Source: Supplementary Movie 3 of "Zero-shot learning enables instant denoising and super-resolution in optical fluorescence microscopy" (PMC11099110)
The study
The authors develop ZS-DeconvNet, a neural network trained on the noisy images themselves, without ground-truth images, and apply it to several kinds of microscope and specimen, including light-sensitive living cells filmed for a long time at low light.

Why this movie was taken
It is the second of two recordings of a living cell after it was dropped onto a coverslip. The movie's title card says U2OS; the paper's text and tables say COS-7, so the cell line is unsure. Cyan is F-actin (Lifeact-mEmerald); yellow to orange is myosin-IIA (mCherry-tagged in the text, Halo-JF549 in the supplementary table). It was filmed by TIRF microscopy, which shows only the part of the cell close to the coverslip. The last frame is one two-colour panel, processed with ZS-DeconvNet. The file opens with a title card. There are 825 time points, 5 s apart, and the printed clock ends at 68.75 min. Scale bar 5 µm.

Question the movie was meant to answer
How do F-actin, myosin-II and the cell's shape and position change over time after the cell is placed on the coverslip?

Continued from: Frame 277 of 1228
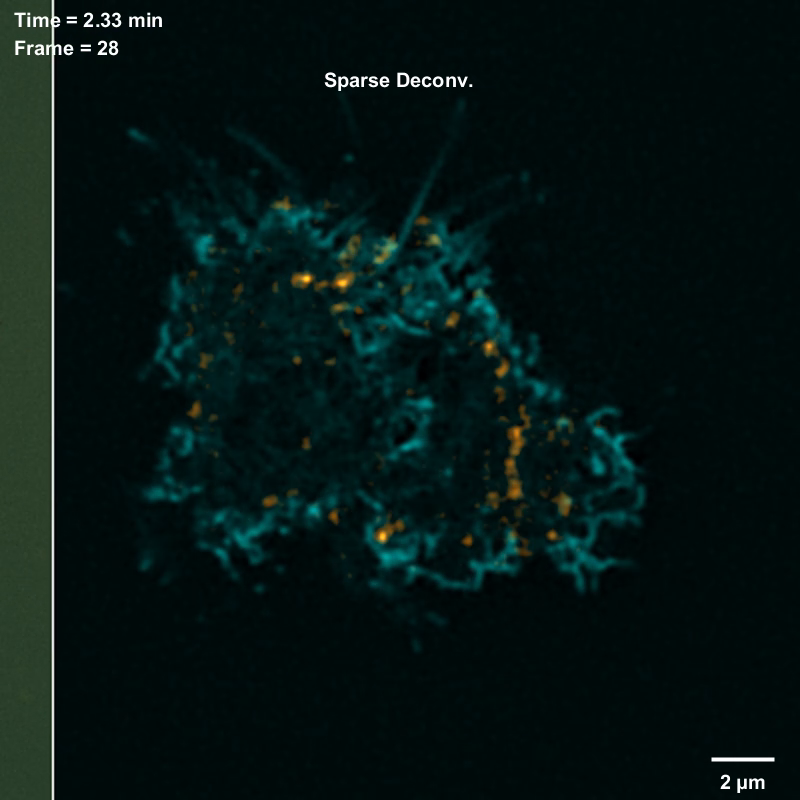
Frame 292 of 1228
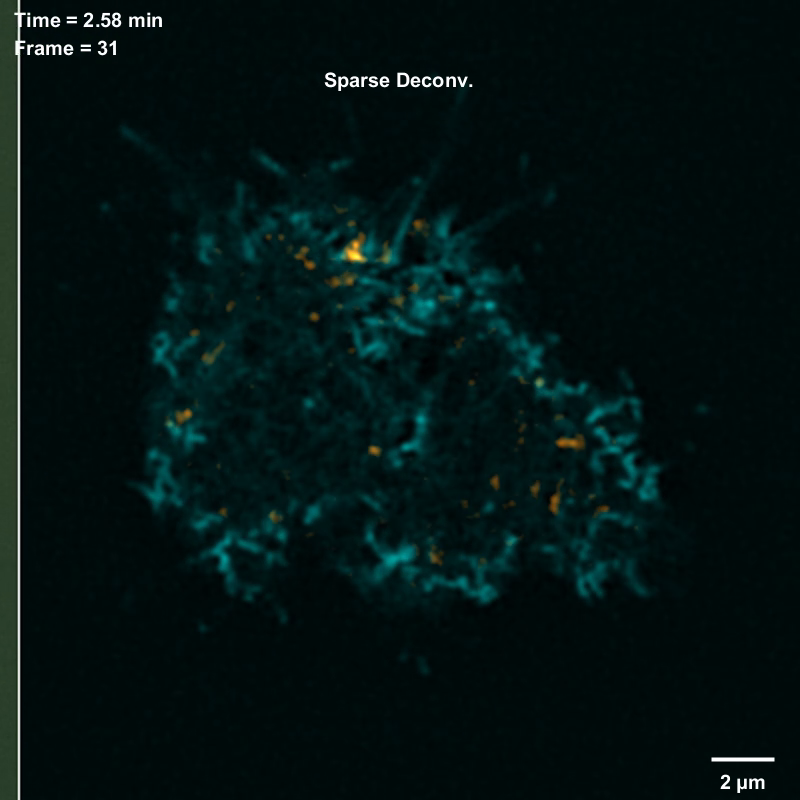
The cell has again failed to keep a myosin-IIA line behind its broadest flank, so the row I took for the start of a lamella did not pass the persistence test. It loosened by 2.42 min, split into clusters by 2.50 min and left a few foci by 2.58 min, some lying about 1–1.5 µm nearer the edge. Filament turnover or cortical lift-off could explain this, but sustained inward flow could not. F-actin at that flank advanced only about 0.5 µm.

Near the base of the long F-actin spike, one myosin-IIA focus brightened in place while the older pair about 1 µm deeper faded, so contractile activity there was probably re-established rather than carried outward. The spike's outer part dimmed but remains faintly visible, which favours lifting off the glass over retraction.

On the opposite margin, a faint F-actin bulge with a myosin-IIA focus at its rim reached about 1 µm beyond the edge at 2.42 min and had largely faded by 2.50 min, probably another bleb.

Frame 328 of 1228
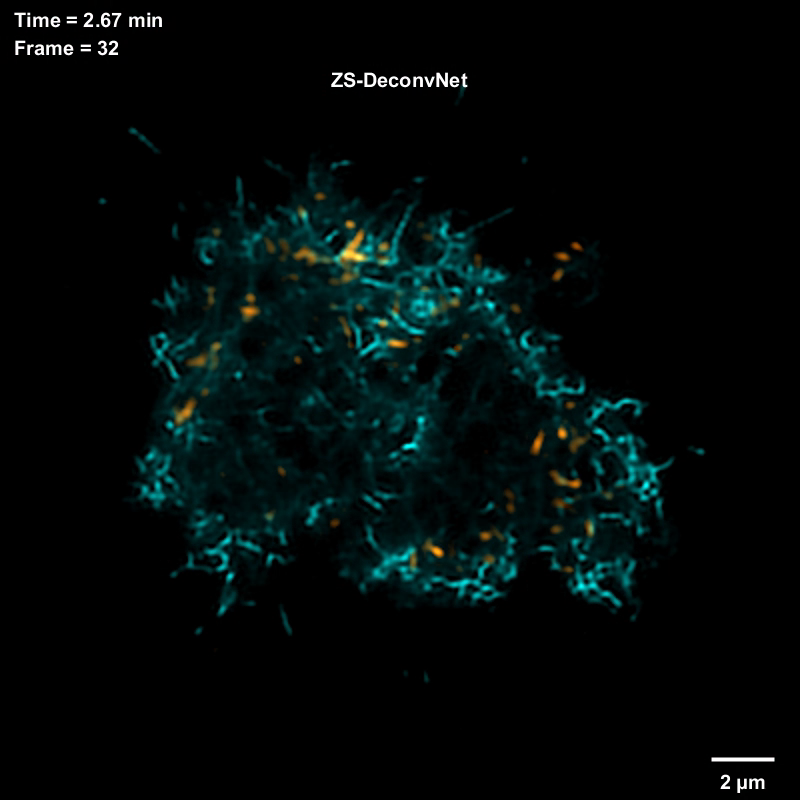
The cell is recruiting myosin-IIA at several sites at once while its footprint barely changes; only one 5-s step has passed, from 2.58 to 2.67 min. On the flank opposite the broadest one, isolated foci brightened and a new one appeared, making a loose chain about 4 µm long just inside the ragged F-actin edge. Faint F-actin strands run along this chain, possibly an early arc, although cortex settling closer to the glass could also raise both signals, and earlier rows dispersed within seconds.

On the broadest flank, myosin-IIA foci regrouped without restoring the lost line, while the cluster near the spike base held its place. Beyond the border between these two regions, three myosin-IIA foci appeared within a faint F-actin haze about 2 µm across, probably another bleb touching the glass.

The sharper F-actin filaments and darker gaps come from the switch to ZS-DeconvNet at the same time point, not from actin bundling.

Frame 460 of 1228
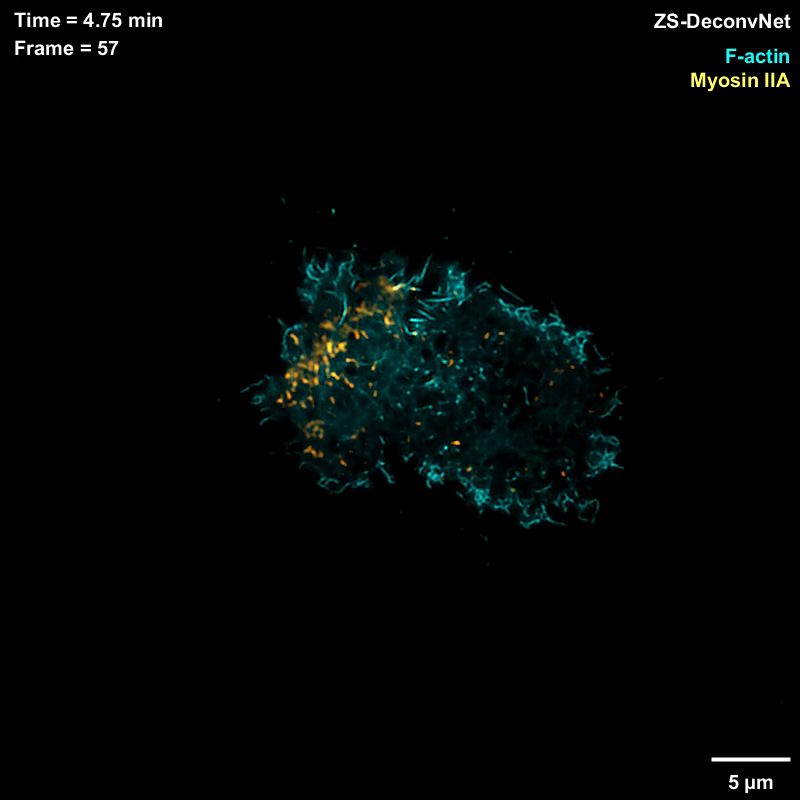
The cell has started to spread in earnest and has become asymmetric: its adhered face grew from about 18 × 14 µm at 3.00 min to 24 × 18 µm at 4.75 min, after barely widening from 2.67 to 3.00 min. Both ends advanced roughly 2.5–3 µm, so this is expansion rather than migration. A spiky, net-like F-actin margin, probably polymerising actin, leads on both sides, while a notch persists between two lobes.

Myosin-IIA thinned to scattered foci by 3.00 min, with most near the spike base. It then formed a dense band about 13 µm long, from there along the flank opposite the broadest one, behind F-actin tufts. F-actin haze also strengthened there, so cortex settling closer to the glass may contribute, but filament assembly is likely. The broadest flank, where I expected a lamella, kept few foci yet still advanced. No long stress fibres are visible, only short parallel bundles.

The three outlying foci vanished within 20 s, as expected of a bleb.

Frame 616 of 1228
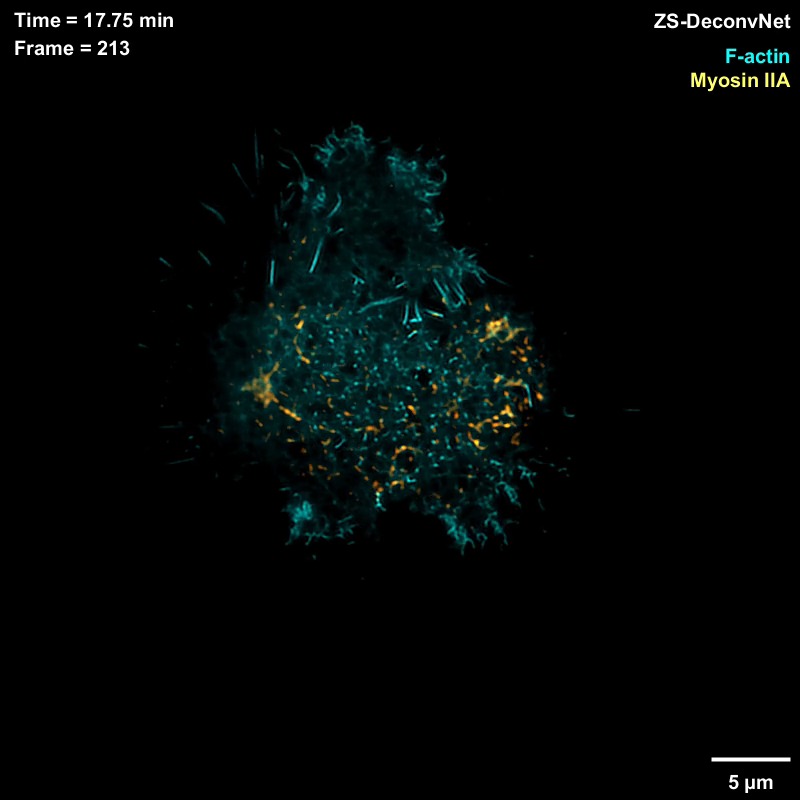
The cell is extending and withdrawing lobes in turn, so its shape keeps changing, yet the cycles leave a net gain: the footprint grew from roughly 300 µm² at 4.75 min to nearly 400 µm². The lobe that advanced from the broadest flank by 7.00 min was poor in myosin-IIA; by 9.00 min it had narrowed and filled with myosin-IIA, and by 11.25 min it was gone. A second lobe, on the adjoining flank, spread behind a bare F-actin margin at 9.75–10.50 min, gained rows of myosin-IIA by 12.00 min and was withdrawn by 14.50 min. The sequence recurred on the opposite side: a myosin-poor lobe extended far by 13.50 min, then shortened with a dense myosin-IIA patch by 15.50 min. Thin F-actin rods remain beyond that side, probably retraction fibres. A further, myosin-poor lobe now leads.

Myosin-IIA rose roughly 2 min behind each front, which suggests that contraction follows protrusion and ends it, though lift-off could mimic some retraction. In stimulated fibroblasts, RhoA reappears at the edge as protrusion stalls and stays on during retraction (PMC4766498). Between about 7 and 10 min most myosin-IIA also moved from the flank of the old band to the half away from the spike base, and most has stayed there.

The centre, dotted with F-actin foci, stays attached. A bundle about 6 µm long crossed the concave edge between lobes at 13.50–15.50 min, then weakened.

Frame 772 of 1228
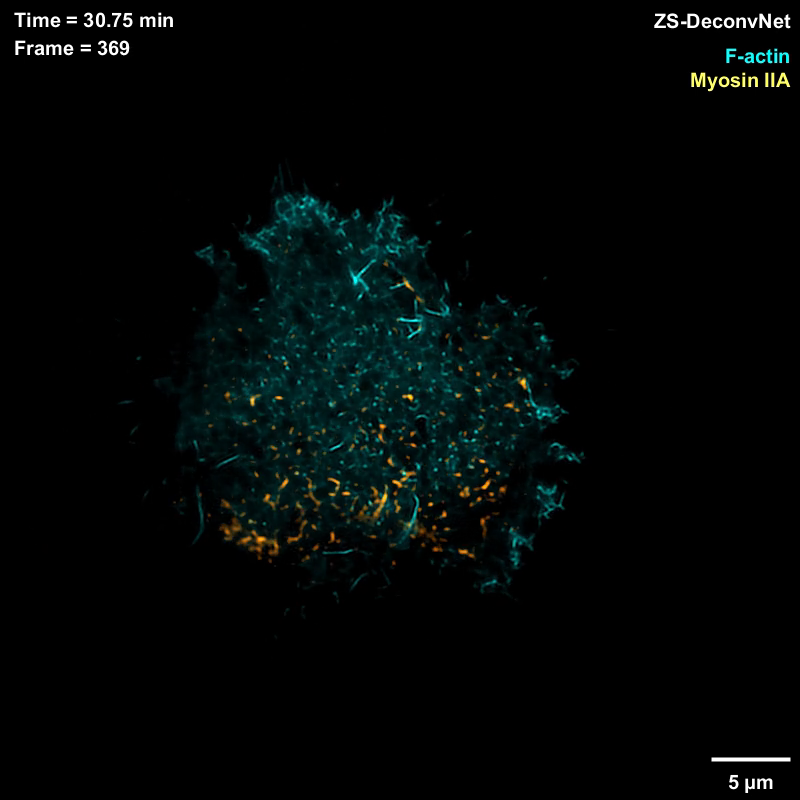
The cell now keeps myosin-IIA on one side for minutes rather than seconds, yet it still does not move off. The leading lobe narrowed and briefly gained myosin-IIA foci by 20.00 min as it shortened, and was largely withdrawn by 22.00 min. On the opposite flank, myosin-IIA lined up across the bay between two F-actin tufts by 19.00 min, in a row about 11 µm long, loosened into clusters by 20.50 min, then gathered again. It spanned the flank as a band by 24.25 min and tightened into a line about 13 µm long by 28.50 min.

Meanwhile, myosin-poor lobes formed at the side. One ended in an F-actin fan about 13 µm beyond the body at 26.50 min, lost its fringe and became hazy, and was gone by 30.75 min. It never held more than a few myosin-IIA foci, so filling with myosin does not explain every withdrawal; lift-off, or pull from the band at its base, could.

The band has now loosened into foci, while spiky F-actin margins protrude opposite and beside it. The band may have been a temporary rear, perhaps held by RhoA activity, but the body stayed in place. A V-shaped F-actin bundle near the new lobe held its position from about 22 min, probably anchored by an adhesion. No long stress fibres are visible.

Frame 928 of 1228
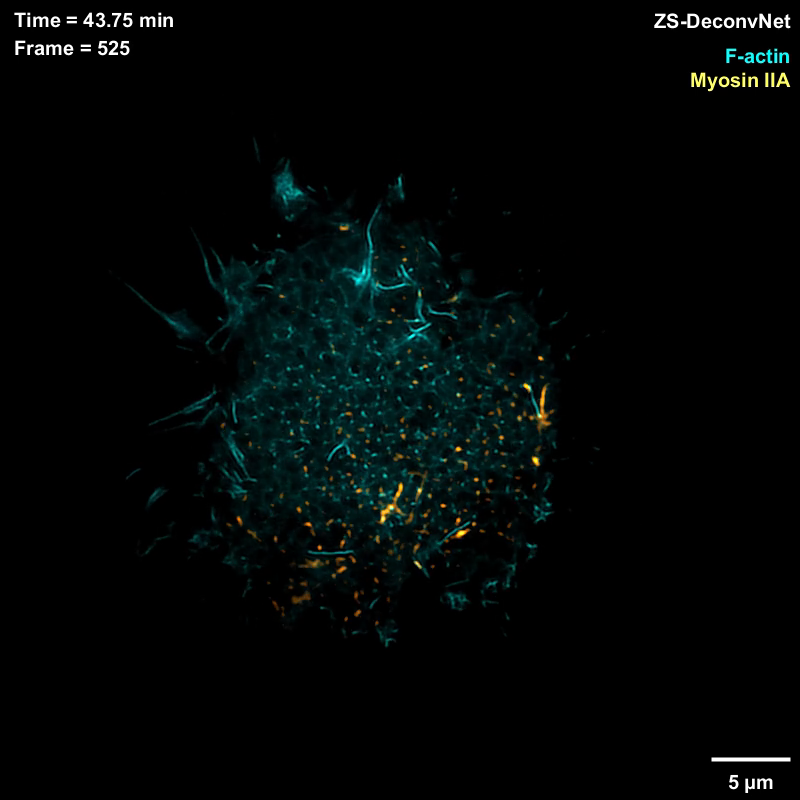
The cell keeps protruding and contracting lobe by lobe, but some F-actin and myosin-IIA structures now outlast these cycles. A lobe with sparse myosin-IIA on the flank beside the V-shaped bundle led with an F-actin fringe from about 31 to 33 min, gained myosin-IIA foci by 35.00 min as the fringe faded, and shortened as they gathered into a curved band by 37.25 min. Another lobe past the old myosin side had a myosin-poor F-actin fan at 39.50 min, gained foci by 41.50 min and shrank around a compact myosin-IIA patch by 42.75 min. No single band marks a lasting rear, although most myosin-IIA still lies in the half of the footprint away from the V-shaped bundle.

The V-shaped bundle held its place and gained a branch about 5 µm long. Another short bundle stayed put from 33.00 min with myosin-IIA at its end, as did a compact cluster nearer the old band, to within 1–2 µm. These are probably adhesion-anchored, perhaps stress-fibre precursors. Opposite the curved band's flank, the edge withdrew about 3 µm by 35.00 min; the rods now beyond it are probably retraction fibres, some perhaps new filopodia. The body has not moved off.

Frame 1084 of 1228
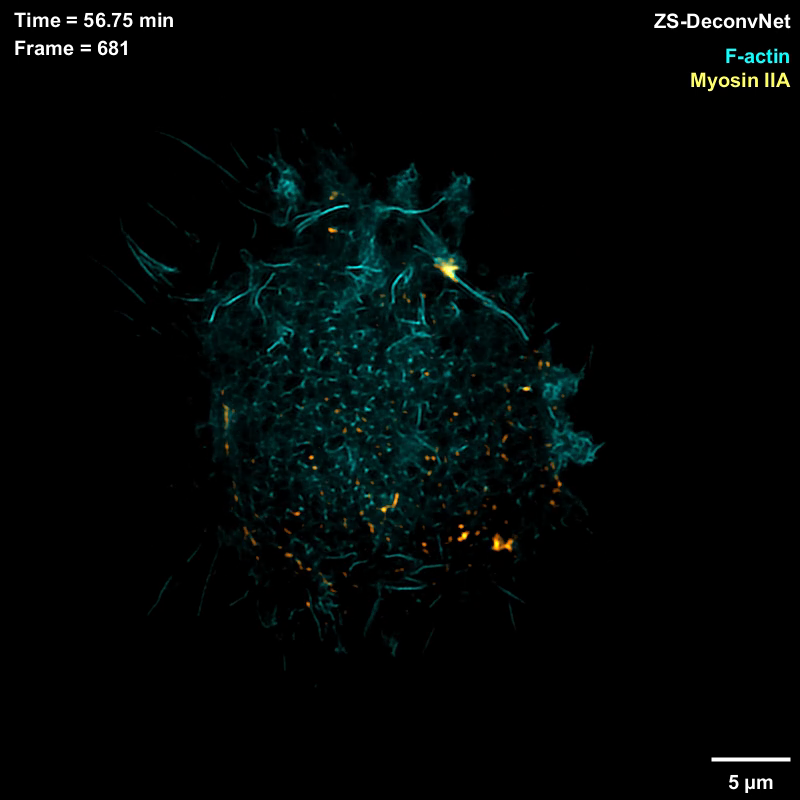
The cell is shifting some contractile structure from scattered myosin-IIA to F-actin bundles along its margin, while the body stays in place. On the flank beside the V-shaped bundle, a thin F-actin bundle crossed the concave edge by 49.50 min and thickened into a cable about 6.5 µm long over the next 3 min. A few faint myosin-IIA foci sat at its inner end, nearer the V-shaped bundle, from the start; dense accumulation came later, from about 53.50 min. This could be a young edge stress fibre under tension, although myosin at one end rather than along its length makes that uncertain.

The V-shaped bundle frayed into diffuse F-actin as curved bundles formed across the bays between neighbouring tufts, so it was not the lasting stress-fibre precursor I suggested. A nearby F-actin fan peaked at 52.50 min and broke up without filling with myosin-IIA, and one on the far side of the cell rose and fell between about 50 and 53 min with no myosin gain, so myosin influx does not end every protrusion.

Elsewhere, the myosin-IIA band thinned to a few clusters, possibly helped by bleaching, and central F-actin foci gave way to a mesh of short filaments. New fans now protrude from the flank beyond the cable.

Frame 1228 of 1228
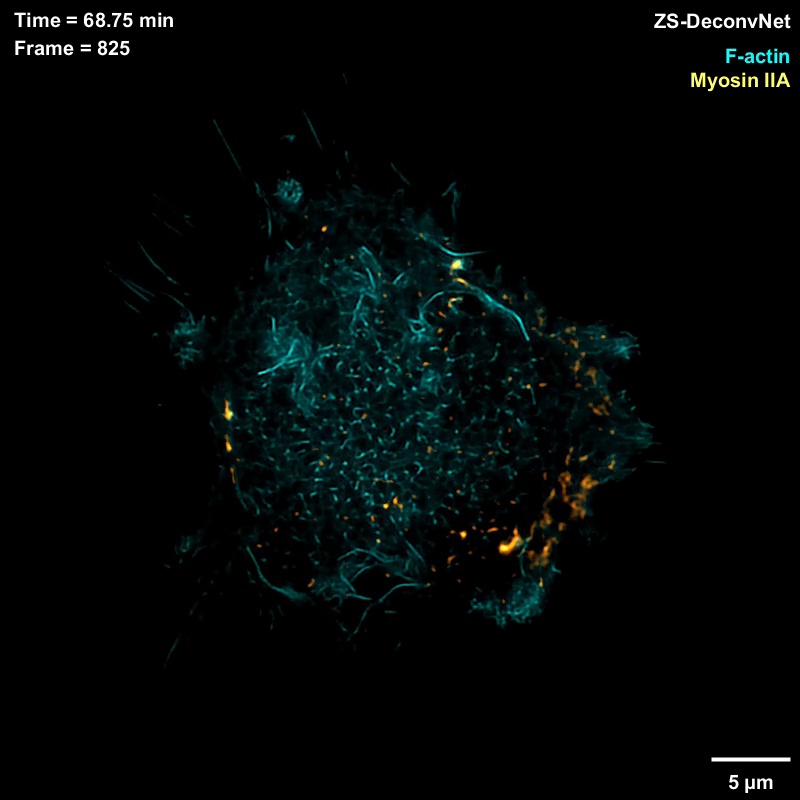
The cell ends the recording still anchored in place, with one flank holding both protrusion and contraction instead of withdrawing. Beyond the cable, F-actin tufts present since 56.75 min gained a row of myosin-IIA at their base from about 58.00 min. One tuft then widened into a fan whose edge lay about 3 µm farther out by 62.75 min, so myosin at the base did not stop this advance. The fan then kept its reach while myosin-IIA became a loose network behind it, probably an early lamella. This new signal makes bleaching a weaker explanation for the earlier thinning of myosin.

The cable kept its outer end fixed. Myosin-IIA spread along its inner part from about 62 min, supporting a young contractile stress fibre, then shrank back to short pieces at the very end. On the flank opposite the fan, a straight, beaded myosin-IIA row about 6 µm long held its place just inside the edge from 58 min on, the steadiest contractile array yet. Curved, myosin-poor F-actin bundles gathered on the side away from the old V-shaped bundle. Over the bays, myosin-IIA lined an F-actin arch at 60.75–62.75 min before the arch dispersed and F-actin filled in behind, leaving an isolated rounded tuft.

Over 69 minutes, scattered contacts became a broad, lobed footprint of roughly 550 µm² through repeated local cycles. Myosin-IIA stayed biased to one half after about 9 min, but no migration followed.

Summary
The cell attaches by coupling actin-driven protrusion to myosin-IIA contraction. At 0 min its cortex touched the glass in patches spanning about 11 µm. Over the first 2 min, F-actin foci linked into a mesh with a ragged, spiky margin, while myosin-IIA clusters appeared and dispersed within seconds, some probably in blebs or cortex rocking on and off the glass. Between 3.00 and 4.75 min the footprint grew from about 18 × 14 to 24 × 18 µm, and myosin-IIA gathered in a band on one flank.

From about 7 to 43 min, lobes extended with F-actin-rich, myosin-poor fronts; several then gained myosin-IIA and shortened, but others withdrew with little. Net spreading continued, more slowly: roughly 200 µm² at 3 min, 300 at 4.75 min, 400 by 17 min and 550 at the end. From 49.50 min an F-actin bundle at the margin became a cable that later loaded myosin-IIA. After 58 min one fan held its reach with myosin-IIA behind it, probably an early lamella. The final footprint is lobed and nearly 30 µm across.

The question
The movie answers this partly. F-actin goes from patches (frame 103) to a mesh with a spiky margin (frames 259 and 460), then to a central mesh with marginal fans and bundles (frame 1228). Myosin-IIA goes from brief clusters to bands lasting minutes (frames 616–928), ending as a network behind the fan and a steady row along the opposite edge. The cell is not symmetrical: between 7 and 10 min myosin-IIA switched sides, and from then on about two thirds or more of it lay in one half of the footprint. The body stays in place without migrating.

TIRF cannot separate assembly from cortex settling, or show the cell above the glass. Time since landing is unknown, processing changes at 2.67 min, and this is one cell. The paper's other cell spread as a round disc with a ring of myosin-IIA, so lobed spreading is not the only route.

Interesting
In three lobes between 5 and 16 min, myosin-IIA rose about 2 min after the F-actin front, and withdrawal followed. This could be delayed RhoA activation; high RhoA precedes retraction in other cells (PMC8942371). I am moderately confident of the order, less of the cause, because a far-reaching lobe (26.50–30.75 min) and later fans withdrew with little myosin and the last fan advanced beyond a myosin row. Rac and RhoA biosensors, plus ROCK or myosin inhibition, would test it.

The cable's F-actin formed and thickened (49.50–52.50 min) with only faint myosin-IIA foci at its end; dense myosin came from 53.50 min and spread along it from about 62 min. This suggests that bundling precedes most contractile loading. Confidence is moderate, from one cable. Paxillin or zyxin imaging would show whether its fixed outer end is an adhesion; laser cutting would test tension.

Rounded F-actin tufts about 2 µm wide, one ring-like, remain outside the margin at 68.75 min. They could be adhesive remnants or podosome-like structures; confidence is low. Membrane, vinculin and Arp2/3 labels, with a height-resolved view, would separate these.

